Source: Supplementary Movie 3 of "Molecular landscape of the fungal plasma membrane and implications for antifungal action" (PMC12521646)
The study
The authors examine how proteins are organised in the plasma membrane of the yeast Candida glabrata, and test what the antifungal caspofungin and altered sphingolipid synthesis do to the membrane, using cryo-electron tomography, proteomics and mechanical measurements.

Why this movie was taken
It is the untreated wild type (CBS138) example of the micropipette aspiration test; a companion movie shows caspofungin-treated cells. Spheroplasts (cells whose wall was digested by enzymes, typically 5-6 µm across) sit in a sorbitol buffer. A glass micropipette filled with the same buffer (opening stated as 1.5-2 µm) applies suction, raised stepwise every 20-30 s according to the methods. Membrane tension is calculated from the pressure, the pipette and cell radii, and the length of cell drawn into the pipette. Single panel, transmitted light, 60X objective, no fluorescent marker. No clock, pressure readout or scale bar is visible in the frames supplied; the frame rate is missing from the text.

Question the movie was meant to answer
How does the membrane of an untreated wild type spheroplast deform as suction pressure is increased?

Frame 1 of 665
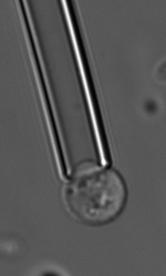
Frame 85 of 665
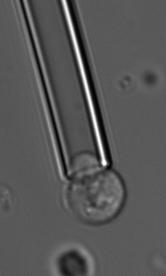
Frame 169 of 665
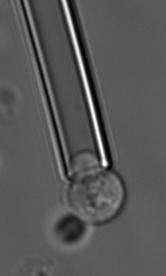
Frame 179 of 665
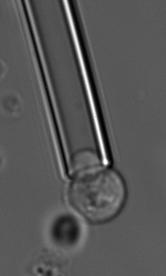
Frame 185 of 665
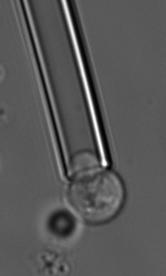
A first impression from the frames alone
The body may shrink more than the notes say, so the inferred 15-25% area gain could be much smaller. The sheets have two panel scales (250 and 300 units wide). After correcting for this, the body extends about 15% less below the bright rim point at frames 467-532 than at frame 1, and returns close to its starting size by frame 603. The notes give about 8% narrowing. With the larger shrinkage, a sphere-plus-cylinder estimate ranges from almost no area gain to roughly 10%, depending on the cap radius hidden by the glass edge. A small cap radius would also imply apparent volume loss under load, which a larger radius removes. This decides whether large membrane reserves, such as eisosome unfolding, are needed at all. Real water loss driven by suction alone is unlikely because the osmotic pressure of the sorbitol buffer far exceeds typical aspiration pressures. Near-constant area, a wrong radius or a focus shift are the likelier explanations. My readings are rough.

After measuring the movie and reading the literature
Aspirated yeast body shrinks, but area still grows
In the one untreated wall-less yeast cell filmed, the part outside the suction pipette shrinks by about an eighth, but the part drawn inside is wide enough to account for it within error, so the outline area still appears to grow by roughly 7-23%, depending on the pipette radius and the starting frame.

Two limits come first. The pipette could not be calibrated independently of the image, and volume does not close in every interval. One untreated cell was filmed, so nothing here speaks for the strain.

The reader noticed that the body of the aspirated spheroplast shrinks more than earlier notes said and suggested that membrane area may hardly grow. The first half is right. In this cell the body radius falls from 30.6 px (frames 1-9) to 26.8 px (480-531), a 12% loss, and the extension below the rim falls by 15%; after release the radius returns to 96-97% of its start. Glass spacing changes by 2% and outline contrast is steady. The caspofungin-treated cell in Movie 4 shrinks 10% and recovers, so shrinkage and recovery appear in 2 of 2 cells.

The second half does not follow. A cell of fixed volume must shrink outside when part of it is drawn in. The question is how wide the cap is. The dome's curvature gives 16.7-18.8 px, and a ray trace shows that the glass should not alter the apparent width of a coaxial body in matched fluid. The radius that conserves volume between start and peak is 15.7-17.6 px, or 17.5-17.8 px over 259 frames. No water loss is therefore required. Area then rises by 16.6% from frames 1-9 or 11.9% from frames 150-222; leaving the radius free between 14.5 and 18.5 px gives 11-23% and 7-16%. Even a 13 px cap gives about 8% from frame 1, at the cost of 12-13% volume loss.

Several measurements go against a clean picture. The best single radius leaves a 3% scatter in volume. Frames 240-300 look about 4% too small and show no area gain over 150-222, although the cap had lengthened. The step near frame 227 would need an impossible 22 px radius, and the release steps up to 20 px. The body is slightly oblate at peak. I read these as shape and fitting error, but they mean the Monte Carlo ranges are too narrow.

The source paper turns these shapes into tension only; I found no area, volume or recovery analysis. Flow into a pipette at constant volume is standard. In fission yeast, total eisosome loss is estimated to free only about 5% of membrane area. If that holds here, the central estimate hints at another reserve, while the low end does not. The cause is untested. The result is mainly a correction: large shrinkage confirmed, the 'almost no area gain' reading not supported.

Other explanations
1. Almost no area gain (the reader's lower bound). At 13 px the gain is still +8.3 to +8.8% from frame 1 and implies 12-13% volume loss; dome curvature gives a larger radius. From the later baseline (150-222) the low end is 7%. For it: frames 240-300 show no gain over 150-222. About 10%.
2. Water loss under suction. Not required at 16-18 px. Inference: the osmotic pressure of the sorbitol buffer far exceeds suction, and size recovers on release. A loss of a few percent lies within the closure error and is not excluded. About 5% as main cause.
3. Focus or scale artefact. Wall spacing moves 2%, ring contrast is steady, and shrinkage repeats in the second cell. About 3% as main cause.
4. Deeper seating at the mouth. The sphere centre moves 5 px toward the rim and back. It adds to the axial shortening (15% vs 12% in radius) and is included in the geometry.
5. Starting slack or unsteady baseline. Real: it changes the gain from 17% to 12%.

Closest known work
PMC9045820 (opened, passages), the nearest: S. pombe protoplasts aspirated with the same tension formula; eisosomes buffer tension after hypotonic shock; total eisosome disassembly is estimated to release only about 5% of membrane area, so the authors invoke another source for osmotic swelling. Same: wall-less yeast, aspiration, need for reserve beyond eisosomes. Differs: species, osmotic challenge; no area-versus-length aspiration curve in the passages read. Left as new: a rough area figure for one C. glabrata cell under suction.
PMC8564416 (opened, passages): plasma membrane vesicles recruit internal nanotubes under aspiration, reversibly, far beyond the 2-4% bilayer rupture strain. Same kind of gain; vesicles, not yeast.
PMC10225623 (opened, passages): T cells; incompressible flow into the pipette, the standard reason an outside sphere shrinks.
PMC11324527 (not opened; abstract opening): eisosome as a stretch-sensitive domain that flattens.

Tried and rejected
First contour tracker captured by the passing dark cell, replaced by a bounded fit; bad frames near 275, 305-325 and 403-430 excluded. Automatic dome template unreliable (9-19.5 px), replaced by subpixel tracing. First Movie 4 tip tracking jumped to a neighbour, fixed by following the wall. Worry that glass magnifies the cap sideways: ray trace shows it does not for a coaxial body in matched fluid. Single-step calibration of radius failed and is reported as evidence against clean closure. Eight literature searches found no yeast spheroplast aspiration paper with area strain.

